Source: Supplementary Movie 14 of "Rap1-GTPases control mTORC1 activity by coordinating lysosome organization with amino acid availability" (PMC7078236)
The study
The authors work on cultured human cells and ask whether the small GTPases Rap1A and Rap1B have a role in lysosome organization and in signaling by the growth-controlling kinase complex mTORC1. They change Rap1 levels or activity, change nutrient supply, and image lysosomes and the actin cytoskeleton.

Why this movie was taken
It belongs to a pair (Movies 13 and 14) filming lysosomes in live U2OS cells with and without Rap1 depletion. The cells express LAMP1-mCherry, a lysosome marker, shown here in white on black. This file is most likely the cells given siRNA against both Rap1A and Rap1B, with Movie 13 the control; the treatment is inferred from the order of the movies, as the full description was not available. Amino acid starvation is not mentioned for this pair. Single panel, live confocal imaging at a single plane, so vesicles can leave or enter focus. The printed clock runs from 0 to 179 s over 180 frames, about 1 s apart. Scale bar 10 µm, in the first frame.

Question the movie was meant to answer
How are the LAMP1-mCherry vesicles distributed in these cells, and how does each move over about 3 minutes?

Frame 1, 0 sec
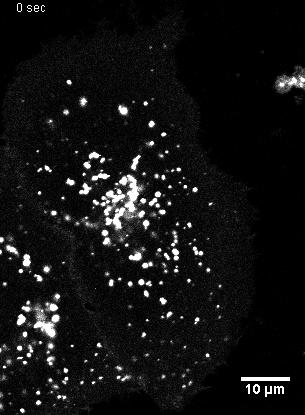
Lysosomes in these U2OS cells are the degradative end of the endocytic pathway and also the platform where nutrients switch on mTORC1. LAMP1-mCherry marks the membranes of lysosomes and late endosomes. From other work, where a lysosome sits depends on opposing microtubule motors: dynein, recruited through adaptors such as Rab7-RILP, pulls it toward the microtubule-organizing centre, while kinesins, recruited through BORC-Arl8, carry it outward (PMC9452499). Actin and contacts with the ER can hold it in place. The experiment asks whether losing Rap1A and Rap1B, the likely treatment here, alters this arrangement or the vesicles' motion.

At the start the main cell holds a mixed population. Many vesicles crowd into a central cluster, probably around the organizing centre. It lies against a dark oval about 15 µm across, nearly free of vesicles and probably the nucleus, whose far side is lined by a few large lysosomes. Many others scatter well into the cytoplasm, though few reach the outermost margin. Most are separate, round bodies of about 0.5 to 1.5 µm, with the brightest probably looking enlarged by saturation. The soft haze within the cluster could be LAMP1 in the Golgi or lysosomes just out of focus. A neighbouring cell has its own cluster plus scattered vesicles, so the pattern is shared. A still frame cannot show which vesicles are moving, and without the control the spread cannot be attributed to Rap1 loss.

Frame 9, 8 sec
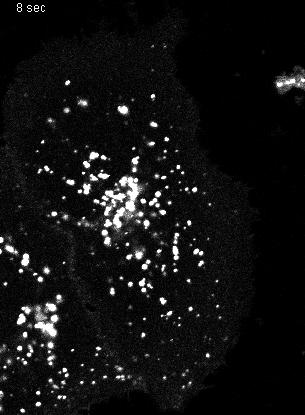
Lysosomes in this cell divide into a largely parked majority and a few that travel in both directions, so the unchanged overall layout hides local traffic. The central cluster and many large outlying vesicles hardly move, consistent with tethering, crowding or balanced motor pulls. Toward the lower periphery, one vesicle travels about 2.5 µm inward over the 8 s. Another stays put, then jumps inward between 1 and 3 s and stops beside a neighbour; contact is clear, but fusion cannot be resolved. Meanwhile one vesicle flanking the probable nucleus and another below the cluster each move about 2 µm outward. Such directed runs with pauses fit microtubule motors, probably dynein inward and kinesin outward, better than free diffusion.

A row of vesicles alongside the cluster keeps its alignment while some members draw closer, perhaps sharing a track. The elongated body above the cluster resolves into separate bodies, so it was probably several vesicles in line. Whether Rap1 loss alters this mobility requires the control.

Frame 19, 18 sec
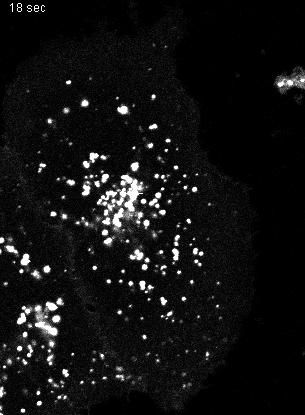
Lysosomes near one another in this cell are now being sent in opposite directions, showing that direction is set vesicle by vesicle rather than by region. Below the central cluster, an elongated body resolves into two by about 11 s. One part creeps toward the cluster, while the other runs outward by almost 4 µm in 7 s, about half a micrometre per second, within the usual range for microtubule motors. They may be two touching lysosomes released onto different motors, probably dynein and kinesin, or products of fission; the frames cannot separate these. A third vesicle, just ahead of the inward one, leaves at about 13 s and travels about 4 µm obliquely toward the cell-cell border, skirting the cluster and still moving at 18 s.

Convergence occurs too: just above the cluster, neighbouring bodies draw together between about 13 and 15 s and end as one compact spot, through either docking or fusion. Most other lysosomes, including the row beside the cluster, stay nearly in place. The sparse vesicles of the lower outer cytoplasm begin to thin, however: a few have moved inward and others dim where they are, as if leaving the focal plane.

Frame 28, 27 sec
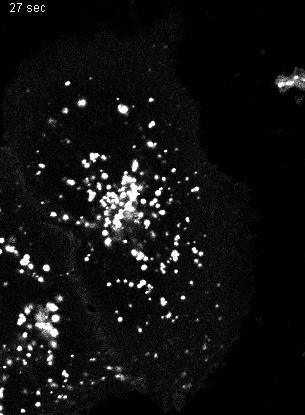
Contacts between lysosomes are proving changeable, as expected if many are brief docking events. In the group below the central cluster, one body separates into two by about 21 to 22 s. The pair then closes up again, lying obliquely instead of stacked, so these are probably touching lysosomes pivoting around one another. The compact spot just above the cluster is stretched again by 27 s, which weakens fusion as the explanation for its earlier convergence, though a deformed single lysosome would look similar.

Transport stays intermittent. Farther out, one vesicle sits still until about 25 s, then moves inward about 1.5 µm in 2 s, while a neighbour creeps outward over the same seconds, consistent with motors engaging separately on each. Nearer the cell-cell border, the vesicle travelling obliquely at 18 s slows by about 21 s and ends beside a small companion. Several small lysosomes fall into an arc by 24 s, perhaps along a shared track, although some may have come into focus. Otherwise the distribution changes little over these seconds.

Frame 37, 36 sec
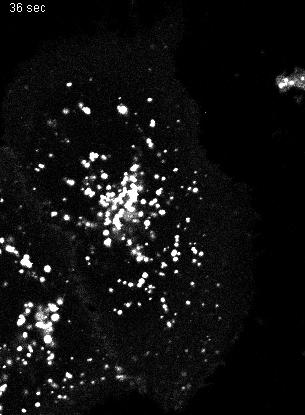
Individual lysosomes in this cell change direction within seconds, as expected if opposing motors share one cargo. Below the central cluster, one vesicle drifts outward by about 1.5 µm until 33 s, then reverses and runs inward about 2.7 µm in 3 s, passing a small lysosome that hardly moved and still travelling at 36 s. A neighbour farther out makes a sustained inward run, more than 4 µm between 27 and 34 s at about 0.6 µm per second, probably driven by dynein along a microtubule. Meanwhile, a vesicle farther from the cell-cell border moves outward by almost 2 µm.

Contacts keep re-forming too. A large lysosome between the cluster and the row below it is nearly still until about 32 s, then moves outward and ends against the row. Nearby, a single-looking body resolves into two after 33 s, through undocking or fission. On the far side of the probable nucleus, a large vesicle shifts inward and a smaller one becomes visible behind it, either budded off, newly arrived or brought into focus. The cluster persists, but the lower outer cytoplasm shows fewer bright vesicles than at the start. The long inward run accounts for one; those that stay put there have mostly dimmed.

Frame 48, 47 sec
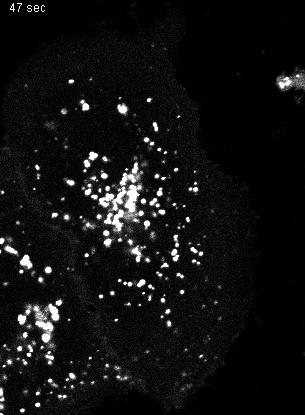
Docking between lysosomes is proving short-lived, and the same vesicle can be pulled back the way it came. The large lysosome that had run outward to the row below the central cluster leaves it almost at once. By 40 s it has travelled roughly 3 µm inward and joined the group just under the cluster, where it stays. Its companion in the row does not follow, so the contact was probably a loose tether that resumed pull, likely by dynein, could break.

Farther out, two vesicles exchange places. One slides toward the cell-cell border between 36 and about 43 s, while the one that had reversed continues inward over roughly 4 µm, slowing from about 42 s near the spot the first vacated. Independent motor engagement explains this better than bulk cytoplasmic flow.

A close pair above and beside the cluster separates, whereas the large and small lysosomes on the far side of the probable nucleus stay together while turning, which favours a real attachment there. The cluster and most scattered vesicles otherwise keep their places.

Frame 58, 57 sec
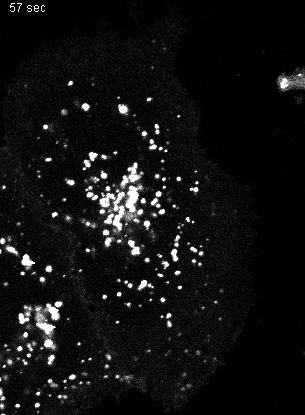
Lysosomes in this cell are also moving in depth, so some apparent gains and losses are probably shifts through the thin confocal plane. Near the border-facing end of the probable nucleus, a diffuse spot sharpens into a compact vesicle from about 51 to 55 s, while a lysosome between the cluster and the cell-cell border dims. These opposite changes argue against whole-cell focus drift.

The small companion of the large lysosome beyond the nucleus is gone by about 52 s, with a faint body nearby that may be it, so the attachment I inferred was at best temporary.

Contacts are also made and lost within the plane. Just above the cluster, one vesicle emerges faintly near its tip, brightens at about 50 s and runs outward along the flank of the nucleus, nearly 3 µm in the next 7 s. It ends touching a lysosome parked there, and kinesin is the likely motor. Below the cluster, a trailing body draws up against its neighbours. Near the cell-cell border, another lysosome moves obliquely inward by about 2 to 3 µm, probably on a microtubule. The cluster persists.

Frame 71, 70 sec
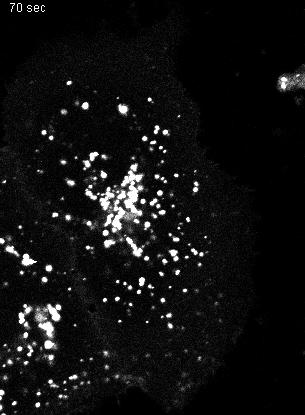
Lysosome transport in this cell can be carried through in instalments that keep one direction. Above the central cluster, on the side facing the neighbouring cell, one vesicle moves inward by about 3 µm from 57 to 68 s, then stops. It does so in two bursts, with a pause of about 3 s near 59 to 62 s. The return to the same heading after the pause fits dynein that lets go or stalls briefly, perhaps against a tether or an opposing kinesin, on the same track; simple diffusion would be less consistent in direction.

Shared alignments prove temporary. A file of lysosomes between the cluster and the free margin loosens after about 61 s, its members ending scattered, so any common track did not hold them together. At the cluster's lower edge, meanwhile, a pair becomes an elongated chain by 70 s, through lysosomes lining up or one stretching into a tubule.

Beside the vesicle that sharpened near the border-facing end of the nucleus, a second becomes compact by about 63 s, probably also entering the focal plane. Most of the cluster and the large lysosome beyond the nucleus stay put.

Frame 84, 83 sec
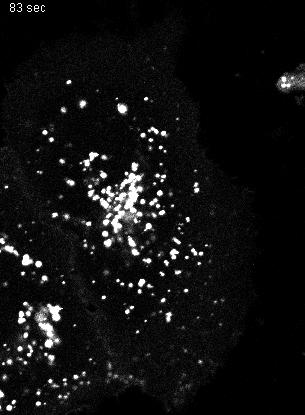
Lysosomes in both cells are now moving into contact, showing that directed transport can bring separate organelles together. Below the central cluster, one vesicle moves outward by almost 3 µm, reaches a smaller neighbour by about 79 s and continues slightly past it. This steady pace, about 0.2 µm per second, fits kinesin working against drag. Farther out, another lysosome stays put until about 79 s, then moves roughly 1 µm inward and touches the one ahead by 83 s, probably under dynein. In the neighbouring cell, a lysosome waits until about 76 s, then jumps nearly 2 µm toward a larger group. Touching bodies remain distinguishable, so fusion is not shown.

At the cluster's lower edge, the chain begins to resolve into two bodies by 83 s, favouring aligned lysosomes over one tubule. Toward the cell-cell border, a small pair gives way to several vesicles by 76 s, through separation or entry into focus. The overall distribution is unchanged.

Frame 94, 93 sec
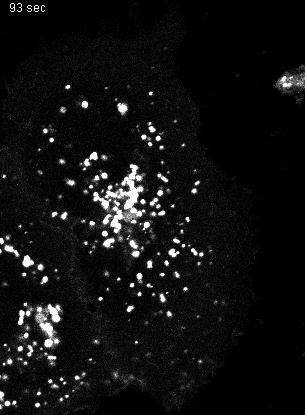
Lysosomes below the central cluster are exchanging partners. The pair farthest below it keeps one member almost in place while the other leaves between about 85 and 88 s, runs roughly 3 µm inward and joins the lysosome ahead. That is close to 1 µm per second, faster than the slow runs described earlier, and probably reflects dynein working after a contact gives way. The arrival and its new neighbour stay together to 93 s as an elongated body, through docking or early fusion. A large lysosome nearer the cluster moves inward by just over 1 µm, parting from its close neighbours. Another small pair becomes one compact body only at 93 s, too late to tell contact from fusion.

Among the vesicles beyond the probable nucleus, one shifts about 1 µm inward and another slightly farther outward. The chain at the cluster's lower edge draws close at about 90 s and is two bodies again by 93 s, supporting aligned lysosomes over one tubule. The cluster persists.

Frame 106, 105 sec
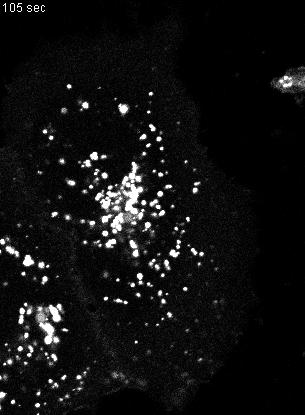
Lysosomes below the central cluster are undocking again. The elongated body left by the last inward run resolves into two lysosomes by about 99 s and stays parted to 105 s, which favours docking over the early fusion I left open. Nearer the cell-cell border, a compact body travels roughly 2 µm toward a lone vesicle, lengthening from about 97 s. By 103 to 105 s it has become a string of small bodies nearly in line with that vesicle. This could be several touching lysosomes spread along one microtubule, or a stretched lysosome or tubule dividing; the frames do not decide.

Joining continues too: between about 95 and 99 s, another vesicle runs 2 to 3 µm inward and docks beside the lysosome ahead, probably under dynein. Level with the cluster, one member of a border-side pair leaves its partner and creeps about 1 µm inward, entering a row that leads to the cluster. The cluster itself persists, so partners change while the overall distribution holds.

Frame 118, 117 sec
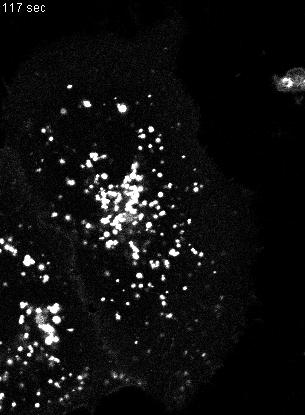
Lysosomes in this cell show here how completely one cargo can reverse. Beside the probable nucleus, a small vesicle climbs outward by about 2 µm until 111 s and meets another. It then turns back and runs about 6 µm inward between 112 and 117 s, at roughly 1.2 µm per second, while the vesicle it met stays. It ends beside a lysosome in the group above the cluster. So long and fast a run probably means dynein took over from kinesin on the same vesicle, and the meeting was brief contact.

Below the central cluster, the string seen at 105 s breaks up, which favours several separate bodies over a continuous tubule, although earlier division of a tubule remains possible. The middle one leaves sideways from about 111 s and runs roughly 3 µm outward by 115 s, where it nearly stops, while its neighbours stay close to where they were. Because it leaves across the line, it has probably transferred to a different microtubule, with kinesin the likely motor; bulk cytoplasmic flow should have carried the neighbours too.

Nearer the cluster, two lysosomes draw together side by side by 117 s, through docking or early fusion. The cluster and most large outlying lysosomes hold their places.

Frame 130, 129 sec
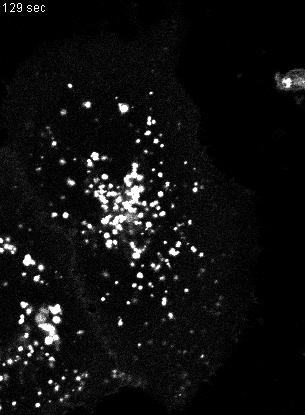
Lysosomes above the central cluster regroup beside the probable nucleus along an outward axis, though not as one unit. The leading body shifts about 2 µm outward and resolves into two by 121 to 123 s. A vesicle behind it runs about 3.5 µm outward between 120 and 125 s, overtaking a slower one and closing on the leaders. The vesicle that had just run inward meanwhile moves another 2 µm inward through the same group, most of it by 120 s. Opposite traffic in so small a space argues against bulk flow and suggests aligned microtubules, probably with kinesin outward and dynein inward.

In the neighbouring cell, one lysosome jumps about 1 µm away from the border at about 119 to 121 s; another moves about 2 µm toward it by 123 s, then almost stops.

Below the main cell's cluster, the two compact bodies that lay side by side loosen into smaller pieces after about 125 s, so undocking or fission has overtaken the close contact. At the cluster's lower edge, a faint arm appears beside the chain from about 123 s, either a LAMP1-positive tubule or small vesicles in line. A vesicle near the cell-cell border fades within 2 s, probably leaving the focal plane. The cluster persists.

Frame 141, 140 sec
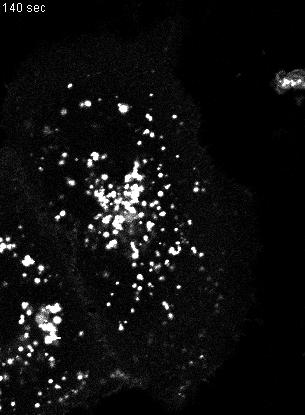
Lysosomes above the central cluster stop acting as an aligned group. One leaves its neighbours between about 131 and 134 s, running some 3 µm sideways toward the free margin, mostly at over 1 µm per second. It then parks while the others barely shift. Such a burst suggests it switched to a different microtubule, with kinesin the likely motor, and was then tethered or stalled.

On the opposite side, toward the neighbouring cell, another lysosome moves inward by 2 to 3 µm over the whole interval, ending beside a nearly stationary one. This slower approach fits dynein working against drag or an opposing motor. Two lysosomes farther along that side also draw closer together.

At the cluster's lower edge, the faint arm is gone by about 136 s while the chain remains. It was therefore transient, but a tubule retracting, small vesicles dispersing and loss of focus would all look alike. Just beside it, two adjacent lysosomes close into an elongated body by 133 s, through docking or fusion. The cluster and overall distribution persist.

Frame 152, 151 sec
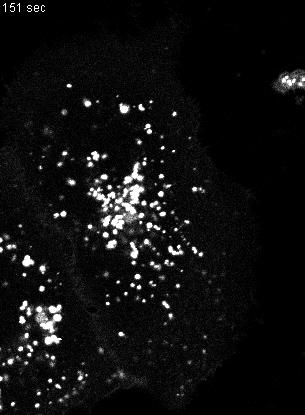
Lysosomes in the neighbouring cell show the same pause-and-run transport as those in the main cell. One stays parked beside its cluster until about 147 s, then moves inward by about 1.5 µm. Another leaves after about 144 s and probably runs 4 to 5 µm toward the cell-cell border, dimming as if it were moving out of focus. Dynein and kinesin respectively are the likely motors.

In the main cell, one lysosome below the cluster runs roughly 3 µm inward, mostly between 142 and 146 s, then almost stops. Farther out, another creeps outward by about 1 µm while its small companion closes onto it. The two travel on as one body, so contact does not prevent transport, although docking and fusion look alike here.

Above the cluster, one vesicle advances about 2 µm outward, mostly by 144 s. The pair behind it closes up and turns, then separates again at 151 s, favouring docking over fusion. The cluster persists.

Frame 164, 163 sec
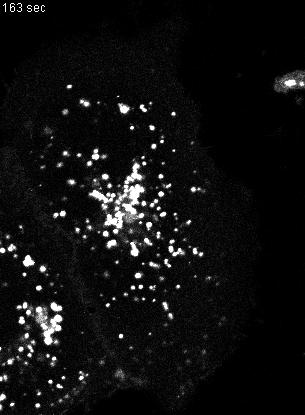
Lysosomes above the central cluster part company and travel in opposite directions, so the separated pair noted at 151 s was indeed held only loosely. From about 155 s its inner member moves roughly 2.5 µm inward, mostly by 159 s, while the outer one shifts slightly outward and back. A neighbour nearer the cluster sits still until about 157 s, then runs over 3 µm outward by 162 s, suggesting dynein and kinesin acting on adjacent cargoes.

Below the cluster, one lysosome parked until 155 s makes the longest run of this interval, about 4 µm inward by 159 s at close to 1 µm per second, and parks again short of the cluster. Dynein engaging after a tether gives way would explain both the abrupt start and the stop.

At the cluster's border-facing edge, several lysosomes pack into an elongated body by 163 s, through crowding or docking; fusion cannot be resolved. Just below, a short file has formed by 159 s and breaks up by 161 s.

In the neighbouring cell, lysosomes at the cluster's edge regroup between 159 and 161 s into a chain joining its upper members. Both clusters persist, despite these changing contacts.

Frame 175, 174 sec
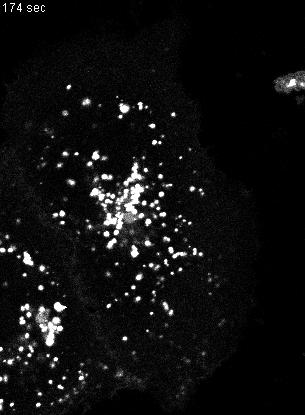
Lysosomes in the main cell leave crowded areas and gain new neighbours, so local traffic continues late in the recording. Above the cluster, one parked until about 168 s shifts roughly 3 µm outward across the probable nucleus, above or below it, mostly by 172 s. It stops just short of the large stationary lysosome on the far side. Another leaves the cluster's border-facing side and runs about 3 µm outward by 167 s, then parks beside a pair. Such bursts and stops suggest kinesin transport followed by tethering or loss of pull.

Below the cluster, one lysosome creeps about 2 to 2.5 µm outward from about 167 s, while another farther along moves about 3.5 µm inward between 165 and 171 s. These opposite paths again favour separate motor engagement over bulk flow.

The elongated body at the cluster's border-facing edge resolves into several vesicles by 174 s, which favours crowding or docking over the fusion I left open. The cluster and scattered population persist; whether Rap1 loss sets this balance still requires the control.

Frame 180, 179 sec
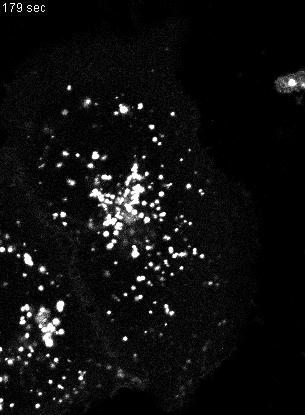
Lysosomes in both cells keep rearranging over short distances in the last 5 s. Below the main cell's central cluster, a compact body widens into two lobes from about 177 s. Another nearer the cell-cell border stretches and dims into smaller pieces by 179 s. Touching lysosomes beginning to part would explain both, although fission or tilting out of the focal plane would look similar. In the neighbouring cell, a large lysosome's pointed extension toward the border disappears as the body becomes upright by 178 s, through a partner turning around it or a short tubule retracting. On the main cell's free-margin side, one vesicle moves inward by about 1 µm while the pair beyond it hardly moves, consistent with dynein acting on that cargo alone.

Over three minutes, continual short runs, pauses and changing contacts have left a persistent cluster and a widely scattered population. Whether Rap1 loss alters this balance needs the control.

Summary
Lysosomes in these cells keep a stable general arrangement while individual vesicles move. A central cluster, probably around the microtubule-organizing centre and beside the probable nucleus, persists from 0 to 179 s in the main cell, and the neighbouring cell keeps one too. Many vesicles remain scattered around them. Most barely shift at any one time, probably because they are tethered, crowded or pulled equally by opposing motors. Others run a few micrometres, pause or reverse, with opposite directions close together (8–18 and 117–129 s), reversals near 33 and 112 s and fast runs at 85–88, 112–117, 131–134 and 155–159 s. Such movements fit dynein pulling inward and kinesin outward, although neither motor is labelled. Contacts form and break, as at 36–40 and 93–99 s, so many were probably docking; fusion was never resolved.

The one lasting change is in the main cell's lower outer cytoplasm, where bright vesicles fall from about 16 to 9 within 40 s and to about 6 by 80–100 s. A few are seen running inward. Those that stay there dim by about a third in 45 s, whereas equally dim stationary ones elsewhere mostly keep their brightness, so a local shift out of focus explains more than bleaching.

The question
Partly answered. The lysosomes form a central cluster plus a wide scattered population that leaves the outermost margin sparse, clearest at 0 and 179 s. Most vesicles stay nearly in place: over any 10 s only about 11% of those tracked shift by more than 1 µm, split evenly between inward and outward. The movers run about 1 to 6 µm, usually at 0.2 to just over 1 µm per second, separated by pauses. The 27–36, 83–93 and 112–129 s intervals show this best. Crowding, saturation and movement out of focus prevent every vesicle from being followed.

Movie 13, the presumed control, shows a different layout, with lysosomes hugging a nucleus-sized clear zone, but the same mobility: again about 11% exceed 1 µm in 10 s, and the median 30 s displacement is 0.4 µm in both. One recording of each, with treatments inferred, cannot show whether Rap1 depletion changes distribution or movement.

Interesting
Large lysosomes may be moved less often than small ones. The large one beyond the nucleus hardly moves from 0 to 179 s while small vesicles come and go. Outside the cluster, bodies above about 1 µm shift by more than 1 µm in 10 s half as often as the smallest (about 7% against 15%). The trend is weak, and clumps and tracking errors could add to it. In other work, swelling lysosomes slowed their diffusion but not their active transport (PMC3908945), so tethering to actin or ER may matter more than drag. Test by disrupting actin or ER contacts.

Many contacts last only seconds, possibly allowing limited exchange without full fusion. Transient "kissing" is known between late endosomes and lysosomes (PMC5026700). Separation is clear in several cases; exchange is a guess. Test with super-resolution membrane imaging and a transferable lumenal dye.

In both cells, clustered lysosomes surround a diffuse, rounded LAMP1 haze about 3 µm across that persists throughout. It could be Golgi LAMP1 or dim lysosomes out of focus. The Movie 13 cell holds dim, sharply rounded bodies of 3 to 5 µm, so a swollen LAMP1 compartment is also possible. Confidence is high that it persists, low about its identity. Test with Golgi and centrosome markers in z-stacks, which would also show whether the thinning of the outer population is real.

